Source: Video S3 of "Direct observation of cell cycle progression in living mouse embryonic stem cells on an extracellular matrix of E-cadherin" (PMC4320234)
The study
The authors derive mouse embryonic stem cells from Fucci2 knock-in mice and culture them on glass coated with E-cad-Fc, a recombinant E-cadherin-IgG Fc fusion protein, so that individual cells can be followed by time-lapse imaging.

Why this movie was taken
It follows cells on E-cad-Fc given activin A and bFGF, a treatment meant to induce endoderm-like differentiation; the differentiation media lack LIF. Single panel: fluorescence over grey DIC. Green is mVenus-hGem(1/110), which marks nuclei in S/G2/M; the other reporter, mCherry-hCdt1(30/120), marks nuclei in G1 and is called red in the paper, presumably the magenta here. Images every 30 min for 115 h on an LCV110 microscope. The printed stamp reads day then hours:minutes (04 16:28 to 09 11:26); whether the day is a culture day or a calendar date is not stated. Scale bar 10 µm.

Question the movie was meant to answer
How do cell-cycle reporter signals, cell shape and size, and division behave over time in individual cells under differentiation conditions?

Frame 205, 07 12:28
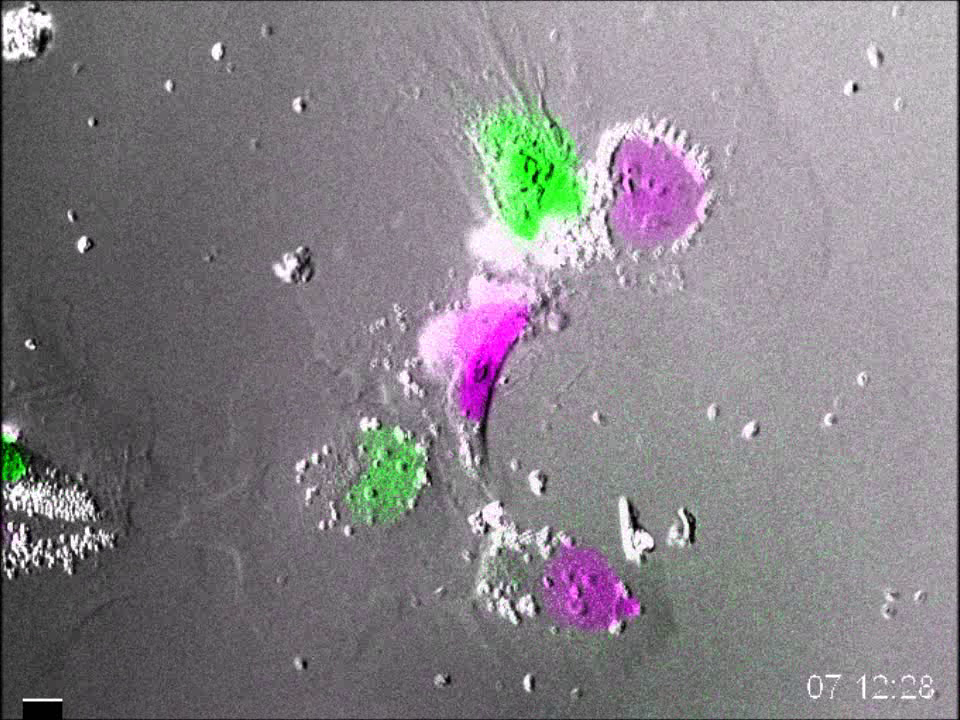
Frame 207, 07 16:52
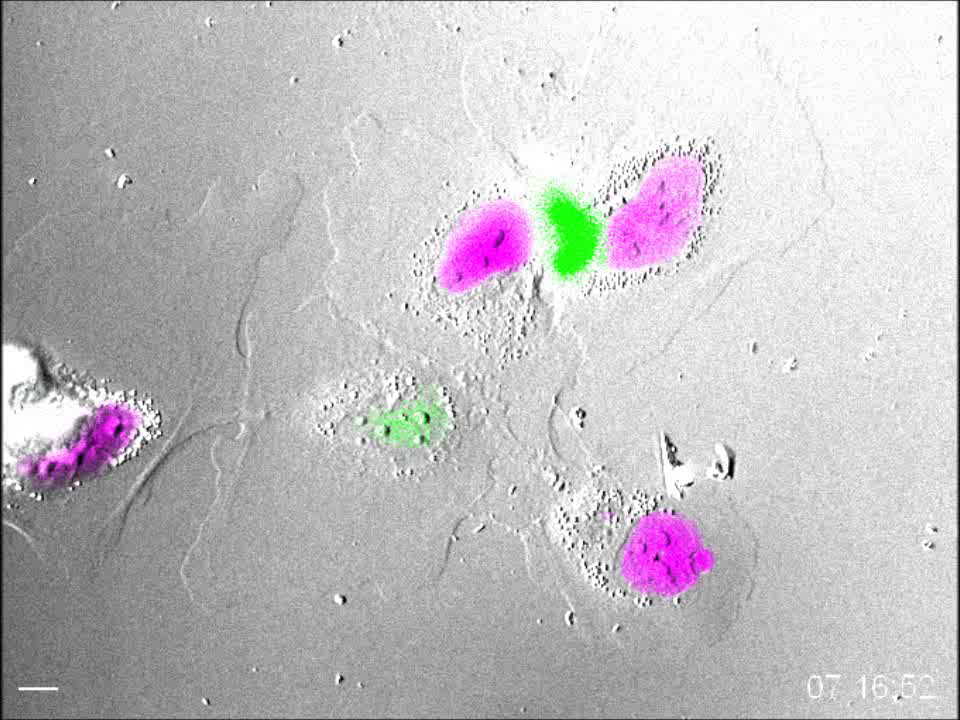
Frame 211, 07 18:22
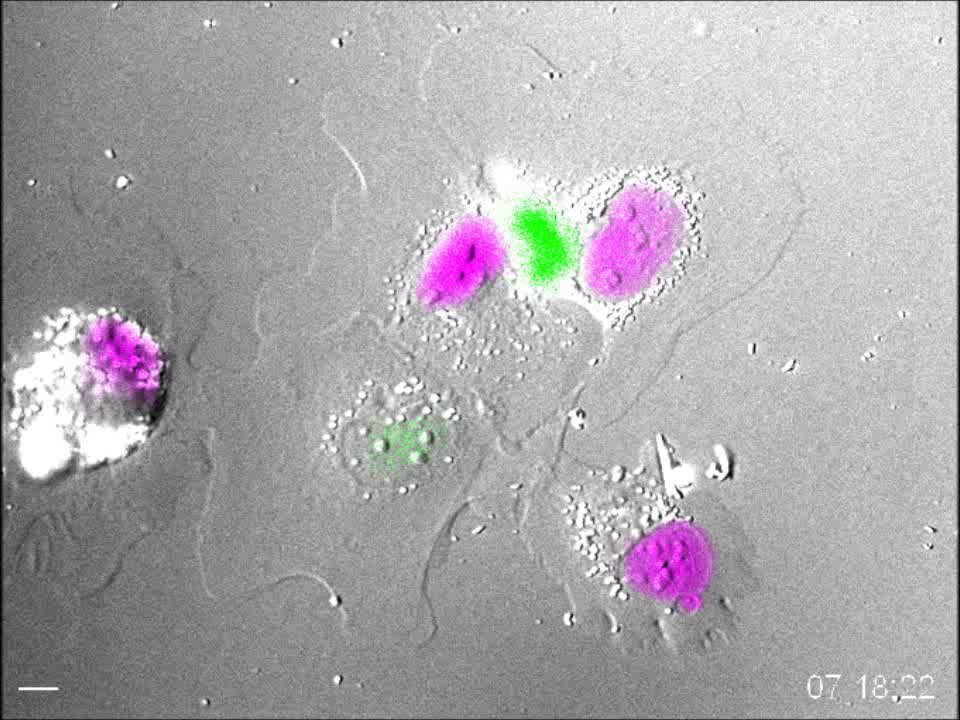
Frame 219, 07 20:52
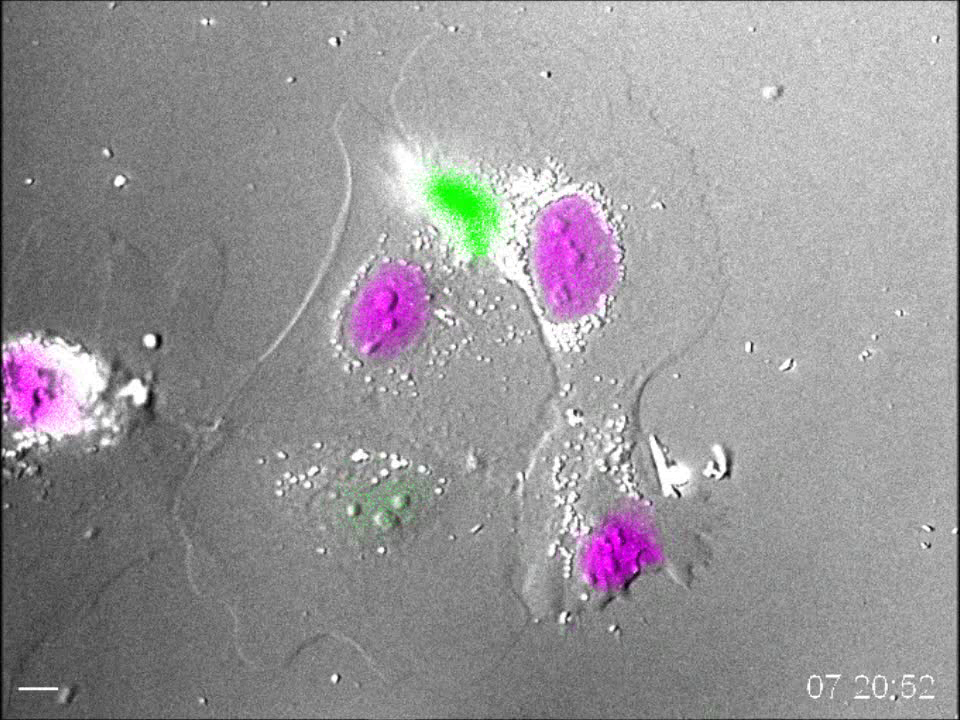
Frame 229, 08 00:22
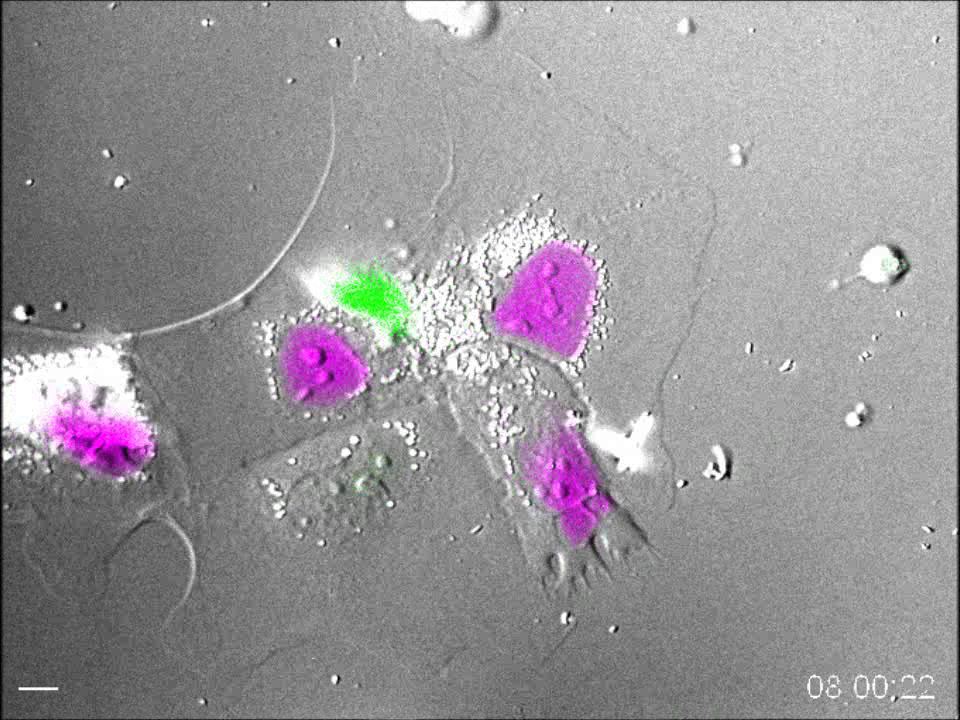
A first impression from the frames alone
S/G2 to G1 switch with one nucleus and no visible division, followed by a G1 lasting to the end of the movie. Frames: at 07 00:58 (frame 171) the cell is flat and elongated with weak mVenus-hGem. By the notes mVenus is gone at 02:58 and mCherry-hCdt1 is clear at 03:28. Frames 180-189 show one long nucleus, with no rounded stage and no sister. If tracking holds, the same cell stays mCherry-positive for about 56 h and carries a broad nucleus. Knowledge: APC/C can be activated from G2 without mitosis (mitotic skipping), leaving 4N G1 cells that often arrest. Inference: E-cad-Fc, activin/bFGF and no LIF, or imaging stress, may push some ES-derived cells into G2 exit and tetraploid G1 arrest. The notes record the switch but do not link it to the later persistent G1. Caveat: early divisions here showed rounding for only one or two time points, so a fast division or a cell replacement could be missed.

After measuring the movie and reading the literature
One differentiating stem cell apparently skips division
In a culture of differentiating mouse embryonic stem cells, one flat cell switched its cell-cycle colour from 'copying or copied DNA' to 'resting' within about an hour without rounding up, splitting or visibly losing its nucleus, and seems to have kept the resting colour for about 56 hours.

DNA content, a chromatin marker and faster imaging are what this claim needs, and the movie has none of them. What follows is one cell: 1 of 5 green-loss events that I checked image by image. Left-edge cells were not tracked.

Fucci2 nuclei should pass from green (S/G2/M) to red (G1) only by dividing. The first reader saw one cell that seemed not to, and the observation holds. The cell enters from the top late on day 06 with a dim green nucleus. Every third frame is a repeat, so real images are 30 min apart. Its green signal rises unevenly to a peak at 01:58, falls by two thirds at 02:28 and is gone at 02:58, when red begins. Display scaling inflates the peak, but a bright neighbour does not change during the loss. No rounded stage, sister or replacement cell appears. One flat nucleus ringed by the same droplets is visible before and after; at 02:28 its green is patchy and its nucleolus faint. This sampling can catch division: 3 of 3 ordinary divisions each show a rounded green cell at one time point, then two colourless daughters.

The nucleus then seems to stay red to the end, about 56 h, but two recording gaps are bridged on neighbour order alone. Its size settles nothing: it is 1.1 to 1.5 times one G1 neighbour, yet another red nucleus grows larger still.

The fifth event is the main warning. That cell also loses green without rounding, but its nucleus visibly dissolves over three images and two red nuclei with a micronucleus follow, apparently in one flat cell. It is best read as mitosis without cytokinesis. Absence of rounding therefore does not exclude mitosis here; the case for skipping rests on the first cell's nucleus persisting, with one doubtful image. I put skipping at about 70%, and a doubled genome at about 50%. Arrest, mechanism and the proposed causes (matrix, growth factors, no LIF, light) are untested.

The paper says of this movie only that red cells appear with larger size and slower proliferation. Fig 4 shows an enlarged lobed red nucleus at day 6 without comment. The two other movies opened are no matched control.

The phenomenon is known: Fucci2 NMuMG cells turn green to red with no envelope breakdown after etoposide and stay tetraploid (PMC3277280), and damaged RPE1 cells collapse from G2 to tetraploid G1 (PMC12316910). Only the drug-free ES-cell setting is new, on a single cell.

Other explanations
1. Flat mitosis without cytokinesis, reforming one nucleus or two apposed ones, about 17%. For: case B dissolves its nucleus while flat and ends with two nuclei; case A is patchy at 175 and notched at 193. Against: case B's dissolution spanned three images about 37 min apart, while case A has a visible nucleus before and after one doubtful image, and one nucleus in frames 193-216.
2. Dim mVenus was early S phase and the cell fell back with less than 4N: compatible with 'no mitosis', about 20% overall. For: weak, uneven signal. Against: visible for about 5 h or more before abrupt loss.
3. Missed ordinary division or cell swap, about 8%. Against: continuous position, droplet collar and nucleus; no sister; 3 of 3 ordinary divisions were caught.
4. Display scaling, bleaching or focus loss, about 5%. Against: neighbour control (near saturation, so coarse), opposite change in mCherry, DIC in focus.

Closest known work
Nearest, opened at passages: PMC3277280 (2011, shared authors, same Fucci2 reporter). Etoposide-treated NMuMG cells turn green to red without division, with no envelope breakdown or chromosome condensation, and most stay tetraploid with large red nuclei to 96 h. Same colour sequence and persistence; differs in cell type, drug and measured DNA content. 
PMC12316910 (opened at passages): RPE1 FUCCI cells with G2 DNA damage collapse through p21 and CDK2 inhibition to an arrested tetraploid G1. Same fate; damage induced and mechanism tested. 
Abstract openings only: PMC5418196, PMC5007458, G2 exit after damage; PMC2697143, trophoblast giant-cell endoreplication through p57 and CDK1; PMC5125678, TGFbeta1-induced hepatocyte binucleation through cytokinesis failure, a possible parallel to case B. 
Left as new: only the setting, one apparently drug-free case in a differentiating mouse ES culture on E-cad-Fc. My seven literature searches found no such live case, which is a limited search.

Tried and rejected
Missed rounding between listed frames: all real images from 163 to 193 inspected, none. Display rescaling as cause of mVenus loss: not supported by the neighbour. Case B as a second mitotic skip: rejected, because its nucleus dissolves and two nuclei appear. Nuclear area as proof of 4N: rejected, ratio only 1.1-1.5 and another red nucleus reaches 12,100 px. Integrated mCherry as DNA proxy: not used, because display brightness changes at frame 207 and mCherry expression does not report DNA content.

